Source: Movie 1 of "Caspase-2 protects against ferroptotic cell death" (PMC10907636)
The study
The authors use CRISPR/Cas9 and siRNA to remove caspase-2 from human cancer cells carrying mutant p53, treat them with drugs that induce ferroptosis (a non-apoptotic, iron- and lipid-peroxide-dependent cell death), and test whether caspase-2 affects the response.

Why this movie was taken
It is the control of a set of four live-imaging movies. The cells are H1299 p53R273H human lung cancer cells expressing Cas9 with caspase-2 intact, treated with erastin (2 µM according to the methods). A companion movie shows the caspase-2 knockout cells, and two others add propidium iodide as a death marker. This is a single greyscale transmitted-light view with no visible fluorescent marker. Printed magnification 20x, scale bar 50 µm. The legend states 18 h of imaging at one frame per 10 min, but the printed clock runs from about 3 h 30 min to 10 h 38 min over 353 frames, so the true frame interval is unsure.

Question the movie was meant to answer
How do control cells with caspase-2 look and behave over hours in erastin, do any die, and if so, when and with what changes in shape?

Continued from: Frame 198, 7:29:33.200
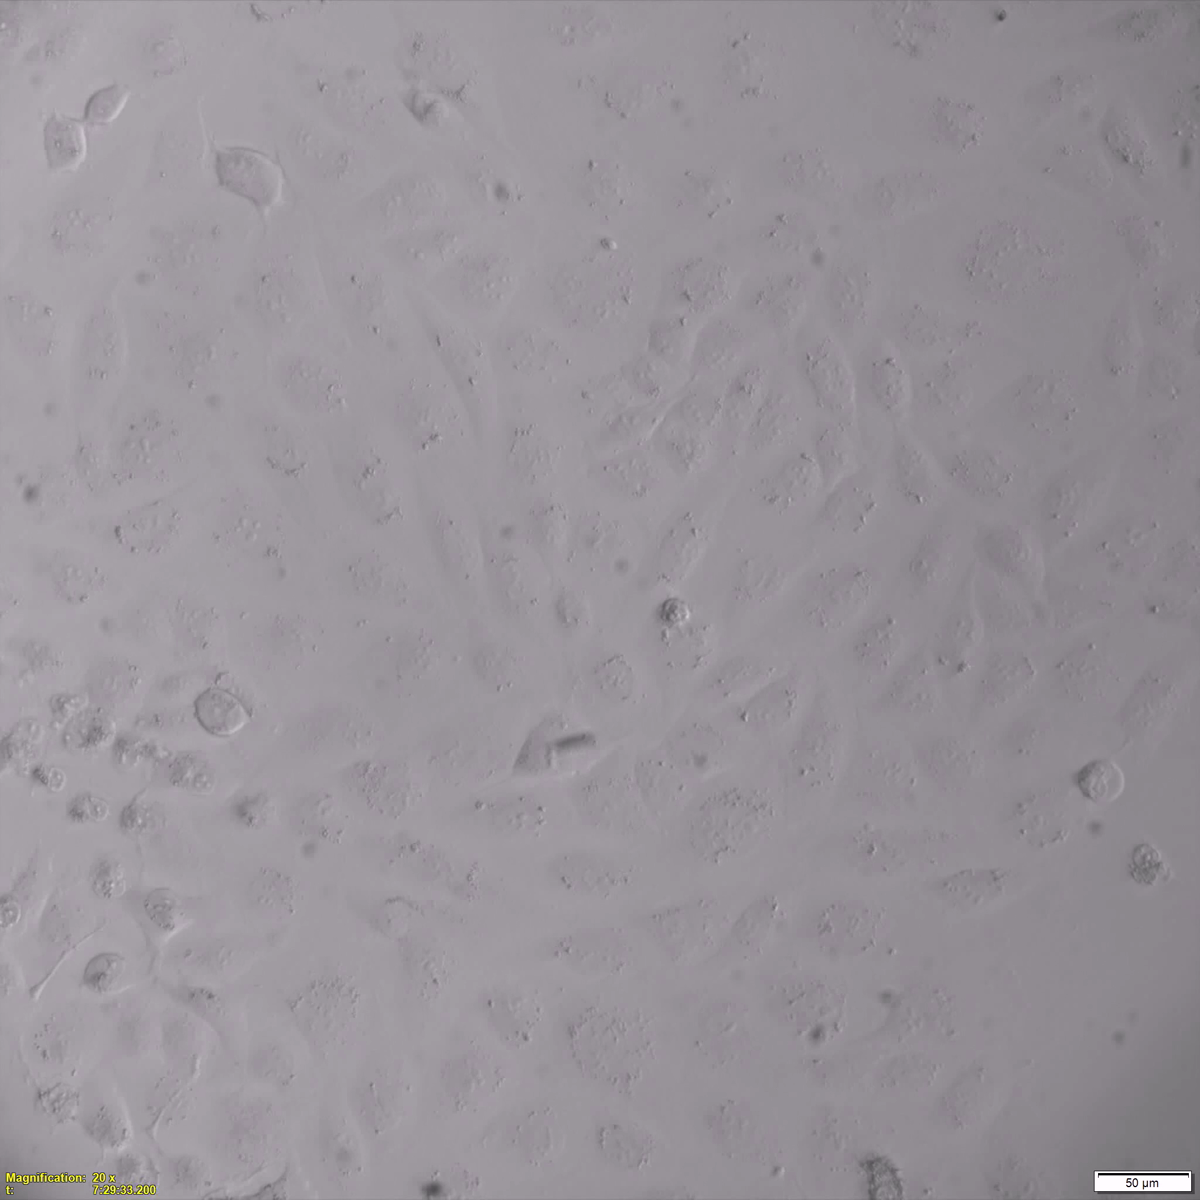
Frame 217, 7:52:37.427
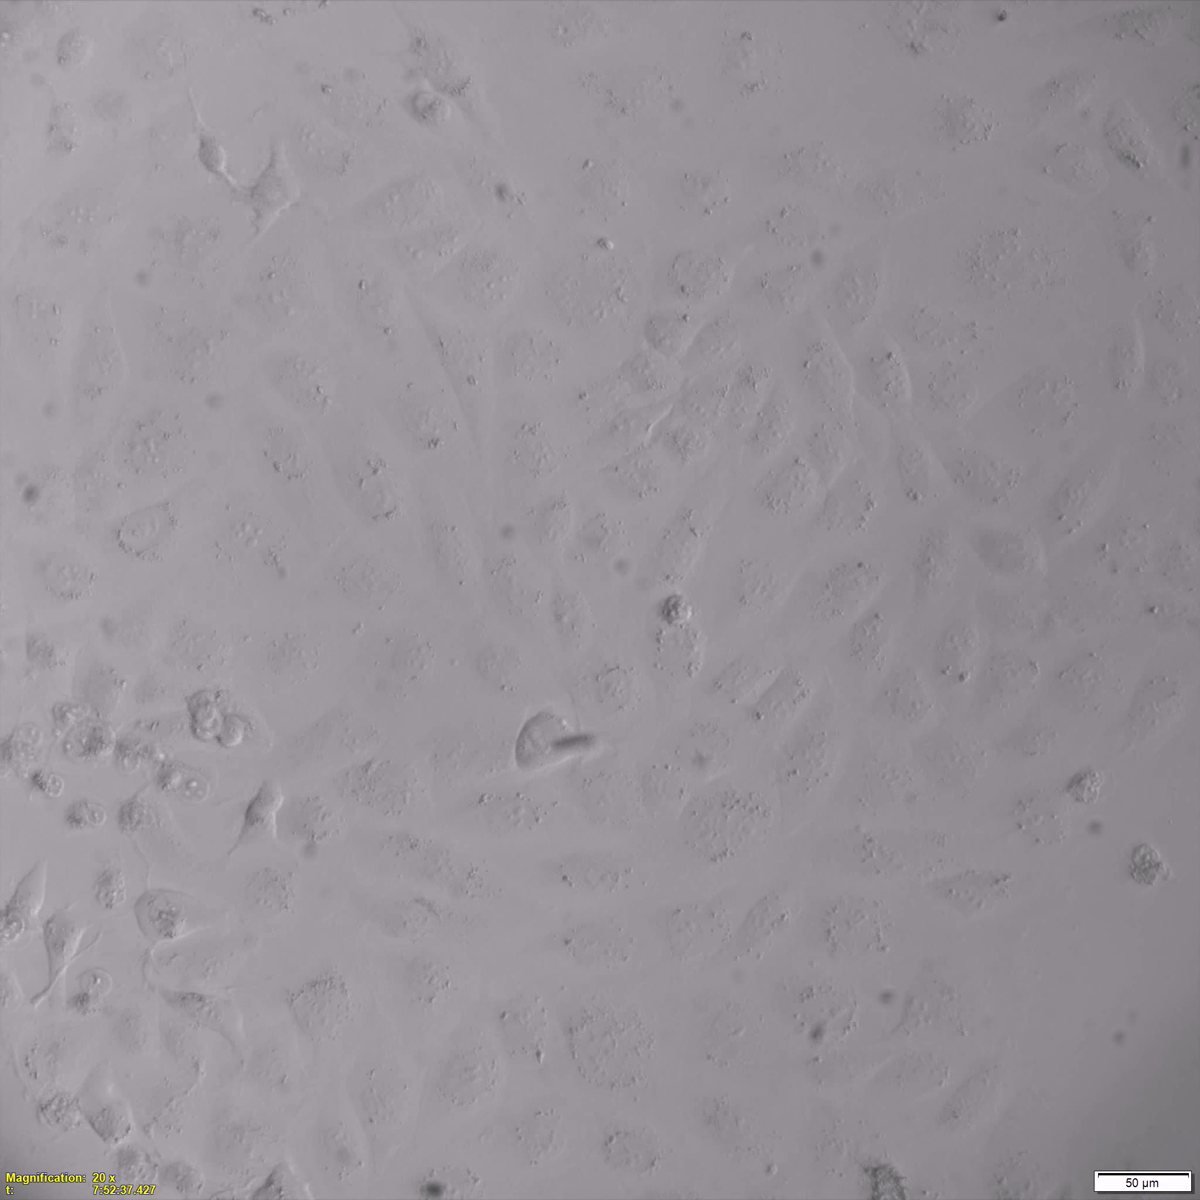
Probable ferroptotic death continues, and ballooning precedes two of the collapses. At the lower right of the left cluster, an already granular cell pushes out a large, smooth, clear bulge over several minutes, then loses it by about 7:42. The rounded cell at the lower left swells more modestly and collapses a little earlier into a small granular remnant. This fits water entering through a damaged membrane that then ruptures, and it shows that granularity can precede ballooning, so it need not mark rupture. The sparse-edge sphere collapses early, completing the path I suspected.

Around the cluster, more flat cells contract into spindles on thin processes, so retraction is reaching their neighbours. Whether a signal spreads between them or each fails alone is unclear.

The long-delayed mitotic cell leaves mitosis at about 7:49, after at least 80 minutes with an abnormal plate. Within about three minutes it furrows into a rounded daughter on one side and two stacked lobes on the other. This is multipolar cleavage, as its three-armed plate foretold, and not collapse.

Most of the layer stays spread. At the upper left the thickened cell divides within minutes and its daughters respread, while the earlier pair flattens. The barred cell left of and below the centre stays undivided while its bar rotates.

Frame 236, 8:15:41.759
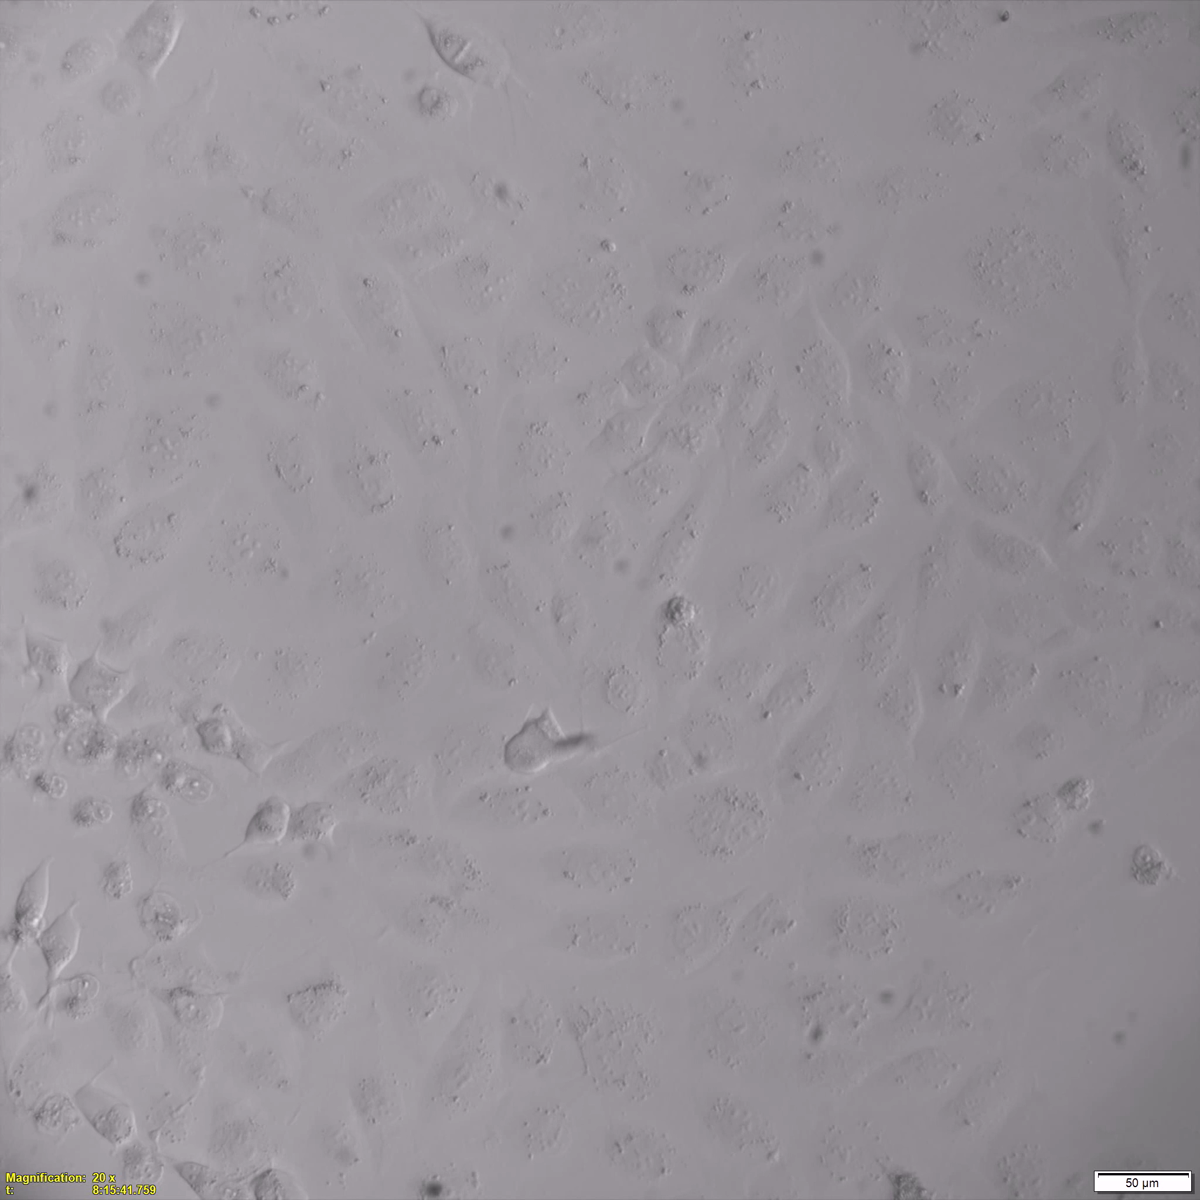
Probable ferroptotic death continues at the lower left while retraction moves outward. The granular, rounded cell below the cluster swells into a broad clear sphere around its contents, then loses that envelope within minutes, leaving a shrunken granular remnant. A contracted cell just below raises a smaller smooth bulge that later fades. Both support my revised order: granularity, ballooning, then collapse, as expected if water enters through leaky membranes that then fail, though rupture is inferred.

New flat cells along the cluster's upper edge thicken and become angular. The spindle cell at its right shortens into a rounder body, and its flat neighbour contracts. Damage is thus local, through spreading peroxidation or shared vulnerability.

The delayed mitotic cell's products separate rather than die. The single rounded daughter flattens and sends out a broad pointed process, while the stacked lobes draw into one compact round body beside it. At least two daughters have therefore formed, likely with unequal chromosome sets.

The barred cell left of and below the centre loses its plate and begins to furrow at the end, after about an hour in metaphase. Elsewhere, the upper-left daughters flatten, a cell above them thickens, and one near the top gains a bar suggesting metaphase.

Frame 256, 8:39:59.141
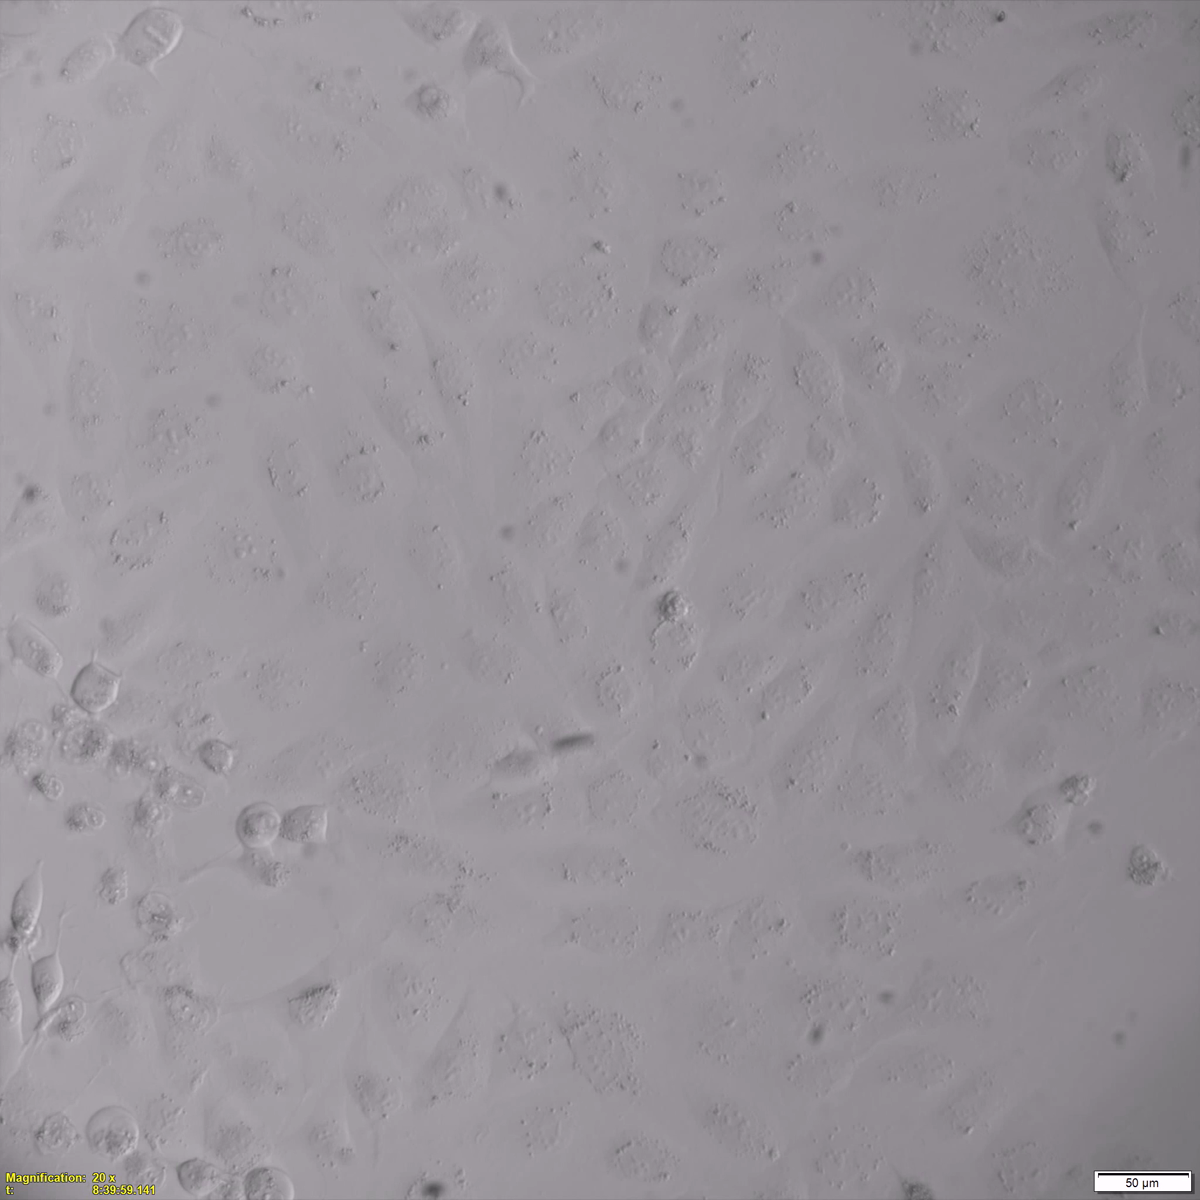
The damaged zone at the lower left spreads mainly through rounding, as cells lose adhesion but have not yet collapsed. The spindle cell at the cluster's right end becomes a smooth sphere within minutes, while its partner stays angular. A cell at the upper edge rounds on short tethers, the small cell with a trailing process pulls it in, and another swells into a sphere with a clear envelope near the bottom. Earlier smooth spheres here later became granular, so these are probably at risk, though none has failed yet. Flat neighbours contract onto long threads and the gap below widens, so retraction still advances from the cluster. At the sparse edge, a flat cell beside the old remnant starts to thicken and draw in.

The products of the multipolar division behave differently. The flattened daughter merges back into the layer, while the compact one stays round and unspread, perhaps because it received too few or unbalanced chromosomes.

Most cells elsewhere remain spread. The cell left of and below the centre divides at about 8:17 and its daughters flatten. The barred cell near the top also divides, and the thickened upper-left cell rounds with a clear metaphase-like bar, so cycling and probable ferroptosis still coexist.

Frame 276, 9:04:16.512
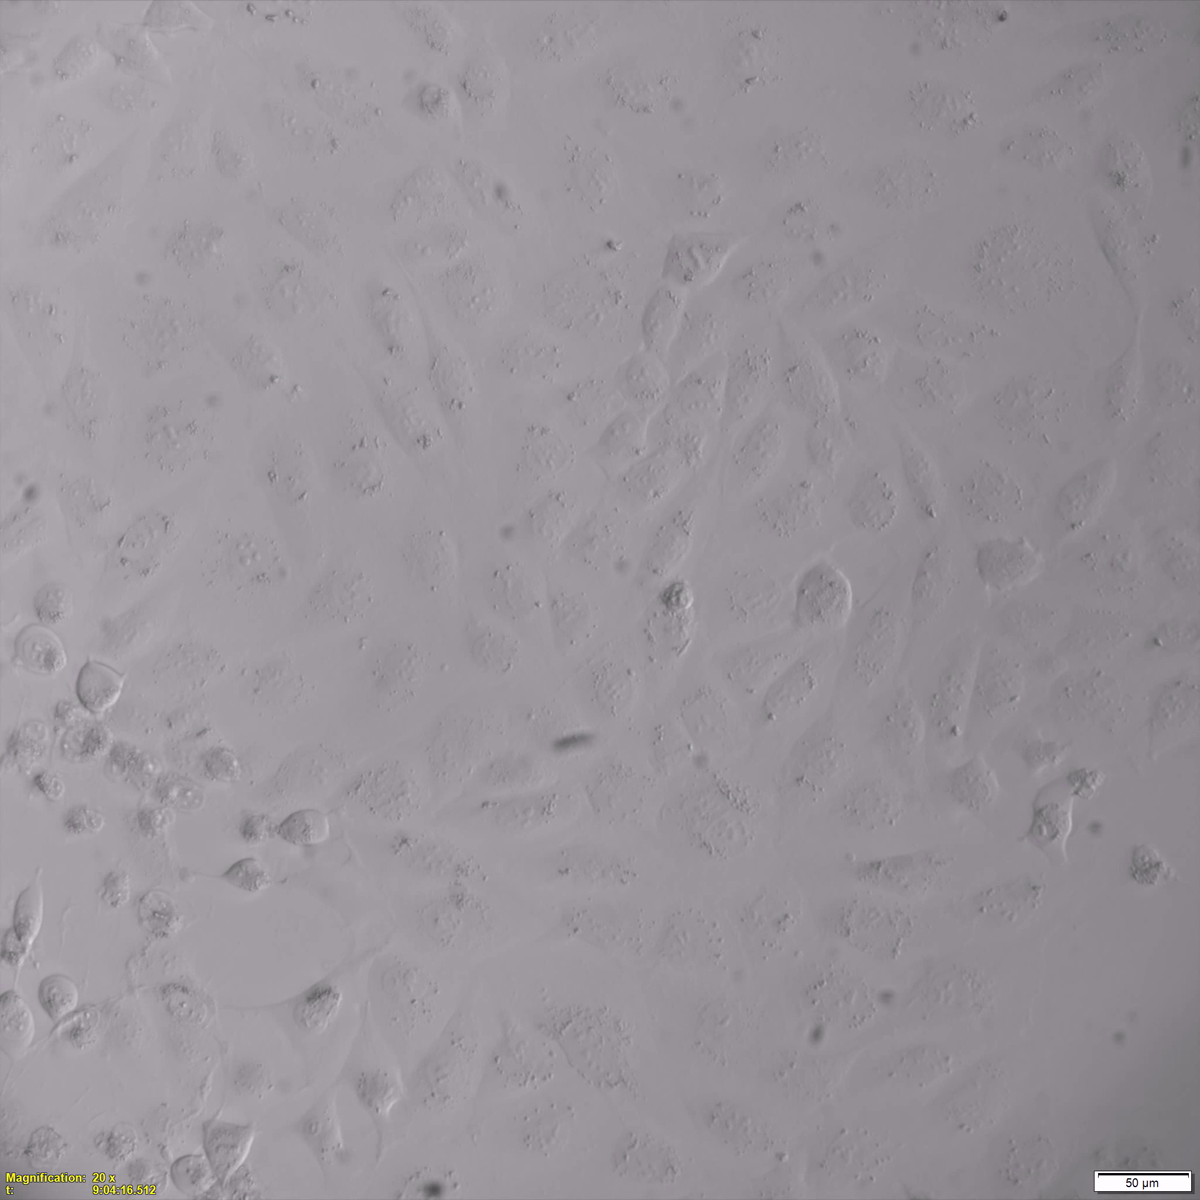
Probable ferroptotic death now reaches the cells I judged at risk. The large sphere near the bottom loses its clear envelope and ends as a rough body, and within the same few minutes the smooth sphere at the cluster's right end collapses into a small granular remnant with little extra swelling. By about 8:45 a rounded cell at the bottom edge has also broken into granular fragments. This strengthens rounding as a warning sign and fits abrupt membrane failure after lipid peroxidation, but shows that visible ballooning is not obligatory.

The right-end cell's angular partner loses its corners and becomes a smooth pear shape over the next 20 minutes, while the cell below compacts. A tethered cell at the lower left withdraws its long process and rounds, and one at the cluster's upper left expands around a granular mass, suggesting swelling. The compact daughter of the multipolar division roughens and slowly flattens, so injury or late spreading is possible.

The upper-left metaphase cell loses its bar and cleaves into two daughters that flatten. Away from the cluster, two central and right-hand cells thicken or round, through mitotic entry or early injury. At the sparse edge, the contracting cell becomes a pear-shaped body with a clear rim on one side of its granules.

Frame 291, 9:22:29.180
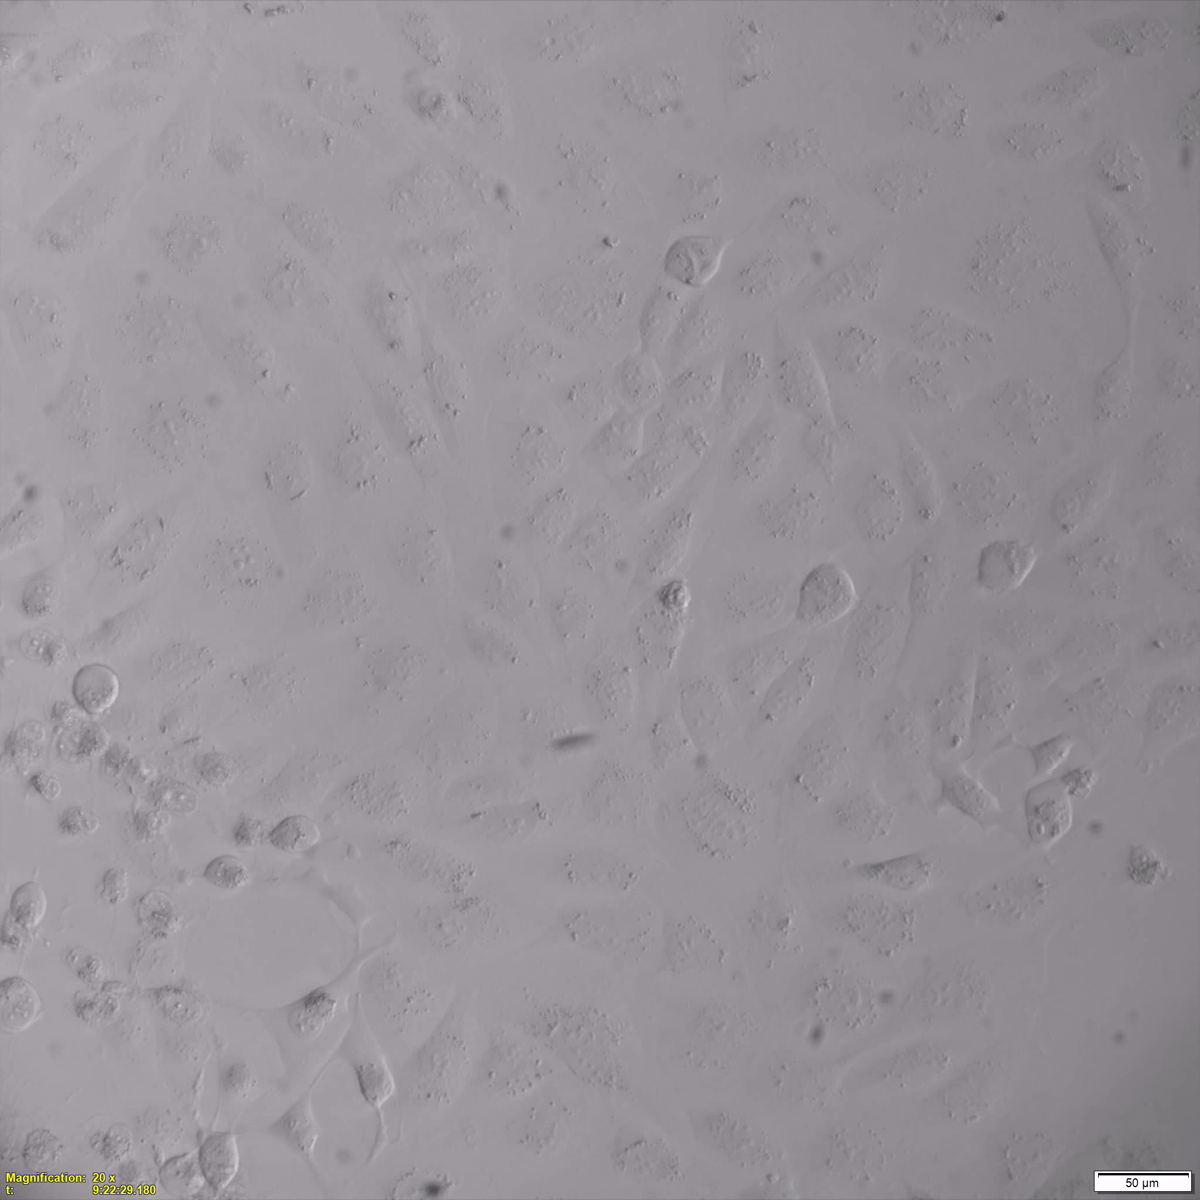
Probable ferroptotic death continues at the lower left, and retraction at the sparse edge grows into a second patch. The cell at the cluster's upper left, which had swollen around its granular mass, loses its clear envelope at about 9:13 and leaves a small rough body, supporting osmotic swelling followed by membrane failure. The rounded cell that had withdrawn its tether collapses into granular fragments within a few minutes of it. Just above the cluster, the angular cell becomes a smooth sphere, while the spindle at the far left shortens, so both may now be at risk. The right-end pear-shaped cell persists.

Near the earlier sparse-edge death, the pear-shaped cell rounds with a clear margin around its granules, and flat cells beside it draw into spindles or compact bodies as gaps open between them. In other epithelial cells, sparse contacts sensitise to ferroptosis through YAP; that, or peroxidation spreading between neighbours, could explain this second focus.

In the upper centre, a fan-shaped cell rounds around a bar-like structure, probably in mitosis. The right-hand thickened cell now also holds an irregular bar, which favours mitosis over injury. The round central cell remains undivided and shows only a faint bar at times.

